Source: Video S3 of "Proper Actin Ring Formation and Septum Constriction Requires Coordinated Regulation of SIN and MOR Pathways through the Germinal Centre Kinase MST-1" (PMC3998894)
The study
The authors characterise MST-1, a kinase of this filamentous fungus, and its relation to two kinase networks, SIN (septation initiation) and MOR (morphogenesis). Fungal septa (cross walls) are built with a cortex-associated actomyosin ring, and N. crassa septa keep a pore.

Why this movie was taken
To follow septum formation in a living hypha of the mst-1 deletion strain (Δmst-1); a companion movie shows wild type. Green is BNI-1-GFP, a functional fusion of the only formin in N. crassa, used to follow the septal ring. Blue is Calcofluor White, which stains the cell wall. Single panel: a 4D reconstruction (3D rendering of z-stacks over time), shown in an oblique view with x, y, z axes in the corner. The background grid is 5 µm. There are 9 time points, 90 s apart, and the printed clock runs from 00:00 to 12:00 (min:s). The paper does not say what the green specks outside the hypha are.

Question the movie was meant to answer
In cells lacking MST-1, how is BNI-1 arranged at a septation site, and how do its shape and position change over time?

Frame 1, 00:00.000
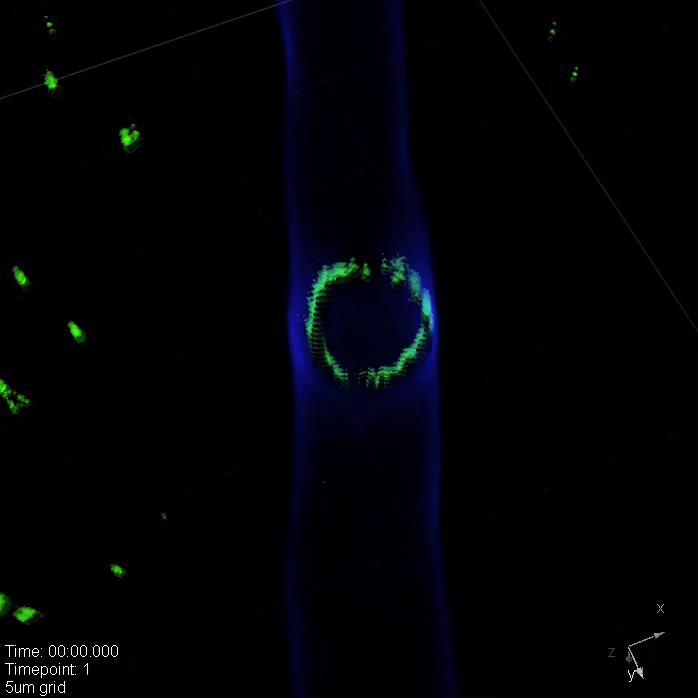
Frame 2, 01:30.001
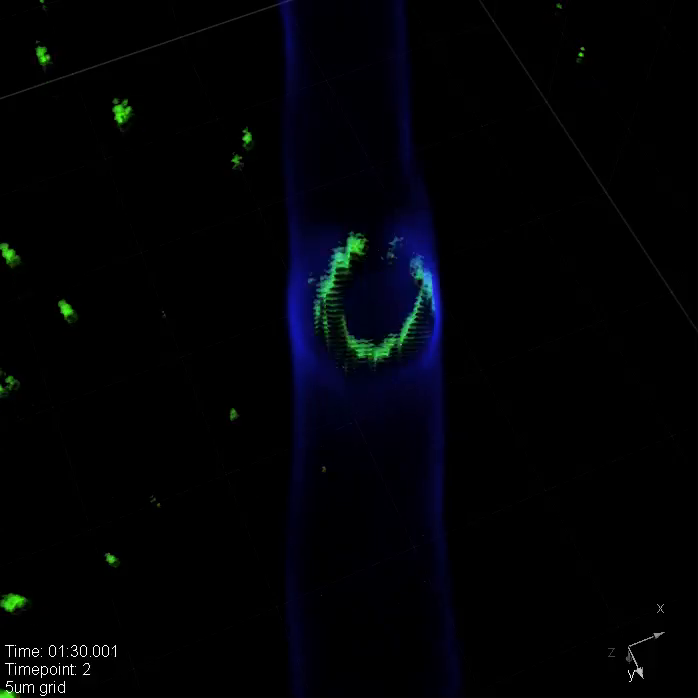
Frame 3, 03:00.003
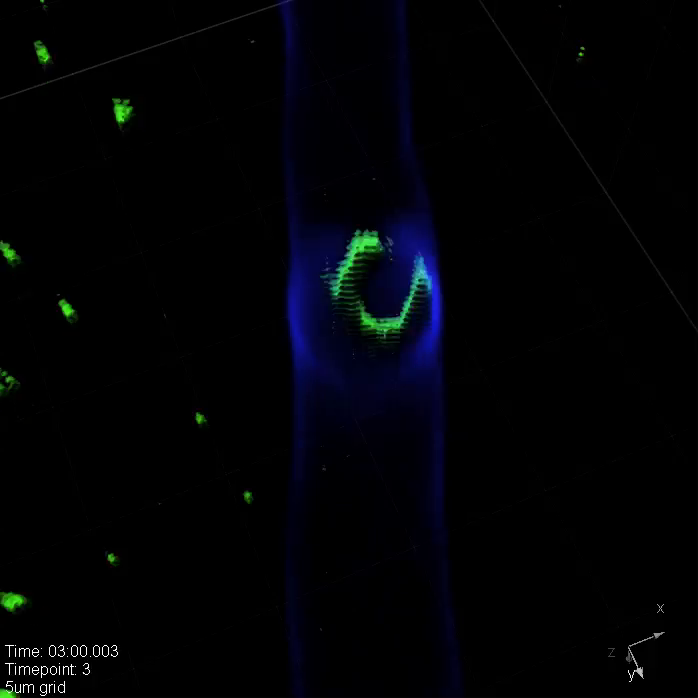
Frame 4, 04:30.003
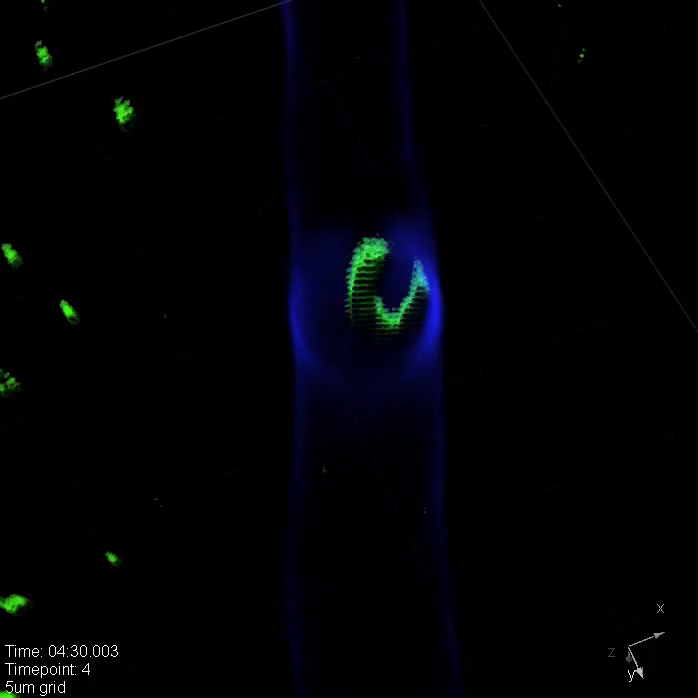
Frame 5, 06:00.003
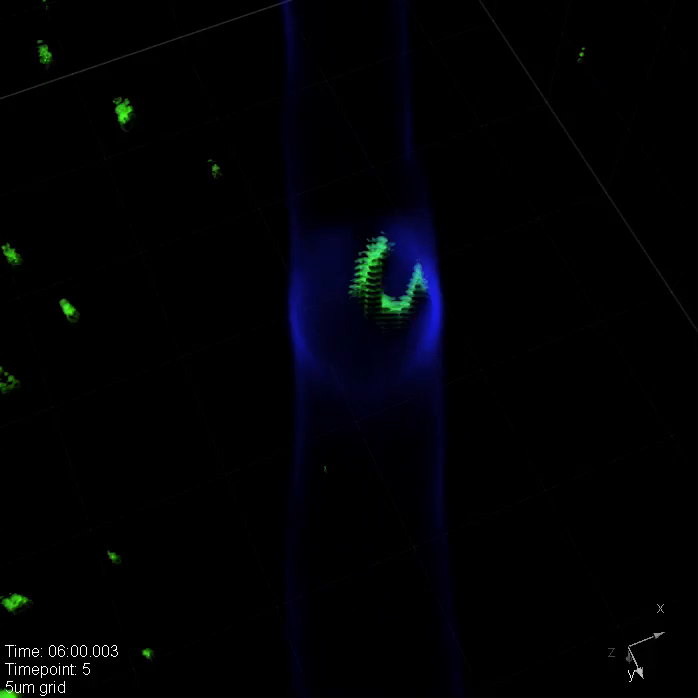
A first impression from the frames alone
The array collapses toward its own gap, as a tensed open arc would. Frames: at 00:00 BNI-1 spans nearly the whole hyphal width, with a gap and overlapping arcs on the far face toward the later stationary arm. From 01:30 to 06:00 the free flank and near curve move inward. Allowing for speck drift, the far limit of the array hardly moves until about 06:00, and the arm stays by the side wall. The array therefore closes toward the quadrant where it was already interrupted. Inference: a closed ring under tension shrinks toward its centre, but an open contractile arc held at both ends straightens toward the line joining them. One early closure defect could then explain both the horseshoe shape and the off-centre constriction, without a separate centring mechanism that depends on MST-1. The notes treat these as two features and invoke uneven anchoring or uneven wall synthesis.

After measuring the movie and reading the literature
Open fungal division ring closes toward its gap
In one filmed fungal cell lacking the kinase MST-1, the ring of formin that builds a cross wall stays open on one side and closes off-centre toward that side, but whether the opening causes the shift is untested.

A fungal cross wall is laid down behind a contracting ring. In wild-type Neurospora the ring closes near the middle, leaving a central pore. In this Δmst-1 hypha the formin BNI-1 forms a horseshoe that closes off-centre. The first reader proposed that the two defects are one: an open arc under tension pulls toward its own gap. That cause was not testable here: it needs many face-on septa or a cut ring, and this paper's movies offer one event in which gap and closure can both be followed.

The movement is seen in that one event. Taking the first ring as the cortex, the centroid of the array shifts from 0.01 to 0.49 of the hyphal radius by 06:00, toward 40-53 degrees. The left and near sides travel most of a radius; the right and far sides hardly move. The lasting gap lies between them, at about 42-92 degrees at 01:30. Drift is negligible from 01:30 to 06:00. A comparable measure on one wild-type ring gives 0.07-0.17. Meanwhile both limits of the array stay within a few pixels while its length halves.

Several measurements speak against the causal reading. At 00:00 the ring is nearly closed, with two small breaks on opposite faces; the near one, at least as wide, heals by the next frame. The wild-type ring also shows small breaks, and its slight drift does not follow them. Dim BNI-1 remains inside the gap for two frames, and the main left tip travels along the far face. The drift direction itself rotates from about 74 to 34 degrees. The array becomes a U and then a V, and fades at 0.4-0.5 radius without reaching the chord. A quadrant that simply does not ingress would give the same fixed limits and drift.

Other material is mixed. One face-on actin still in Fig 3C is C-shaped, with its hole nearer the weak side, which agrees. In Video S4 one of three completed septa closes clearly off-centre, toward a wall bearing a longitudinal BNI-1 band, which favours a cable or spiral joining there. A ring turning off into a spiral would also look gapped.

The paper already says that open, asymmetric rings 'led to acentric constriction', counts 38 of 47 events as asymmetric, and prints this event in Fig 3A. It does not state the direction or discuss tension. The zebrafish work on loose-ended bands is the nearest mechanical study opened.

Verdict: closure toward the lasting gap is seen in 1 of 1 testable event, with a corrected starting state. The link between openness and off-centre closure is the authors' own; the arc-tension mechanism is untested.

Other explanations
1. Tensed open arc held at both ends, shortening toward the chord (the reader's mechanism). For: limits nearly fixed and arc shortening in f2-f5; arc/chord 11.5 to 5.0, and 2.8 by f7. Against: a quadrant that simply fails to ingress gives the same numbers; the main left tip travels; the array becomes a U, then a V, and fades without flattening; the remnant stops short of the chord and the limits withdraw after 06:00; no force measured. About 15%.
2. Tether to a cortical cable or spiral on one side. For: in S4 the third septum closes toward the wall with a longitudinal BNI-1 band (remaining BNI-1 at 314-357, walls about 270 and 362, offset about 0.4 half-widths; late dense part 316-343, about 0.3). Fig 3B and S7 show cables and spirals. Against: 1 septum; no cable resolvable at the S3 ring, though right-hand arcs look doubled in f1. About 20%; overlaps the best explanation, because a spiral's turn-off would look like a gap.
3. Uneven wall synthesis first, ring following. For: bright Calcofluor right and upper right. Against: the wall is bright where the ring does not move, and rendering hides wall behind green. About 5%.
4. Gap is depth loss, stack clipping or display threshold. For: dim patches in the gap; the near break vanished in one frame; wild type shows low bins. Against: the far-left part at similar depth stays bright; the mutant gap lasts from f2 onward in one quadrant. About 5% for the off-centre closure, but about 25% that BNI-1 is weak rather than absent in the gap.

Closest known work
Nearest, opened: PMC3998894 (source): same event, same claim that open rings lead to acentric closure. What is left as new is only the direction (toward the lasting gap, 1 of 1 event) and the unproven arc mechanics. PMC4011870 (Neurospora septal actomyosin tangle, opened by keyword): wild-type tangle condensing to a ring; the only hit was helical filaments, nothing on gaps or off-centre closure. PMC12916326 (zebrafish unilateral cytokinesis, opened by keyword): a partial contractile band with loose ends must be anchored along its length or it collapses; same physical question, different cell, anchored via cytoplasm and microtubules. PMC10709429 and PMC12013513 (C. elegans asymmetric or unilateral closure, abstracts only): attributed to suppressed cortical flow and to anillin, not to a gap. PMC4149541 (Ashbya Agrho5, abstract only): defective septal actin rings. No paper found correlating gap angle with closure direction; the search matches titles and abstracts only.

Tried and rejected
Drift as cause of the displacement: rejected for f2-f5 (within 3 px), while centroid r rises 0.08 to 0.49. Saturation: none of note. Threshold dependence: direction and gap survive thresholds 25-80, except f3 at 25, where a stray speck spoils the hull. The comparable measure on wild type S2 (threshold 45, green>blue filter, rim removed after f3, so not identical): r 0.07-0.17 after f1, with low bins that its drift does not follow. First-frame gap as predictor: not accepted, since the opposite break is at least as wide. S6 (edge-on Lifeact) and S7 (small, oblique spirals): no gap direction obtainable. S4 single plane: eccentricity measurable, gap not; septa 1 and 2 end nearer the middle (last BNI-1 about 294-317 and 309-331), septum 3 off-centre, septum 4 unfinished.

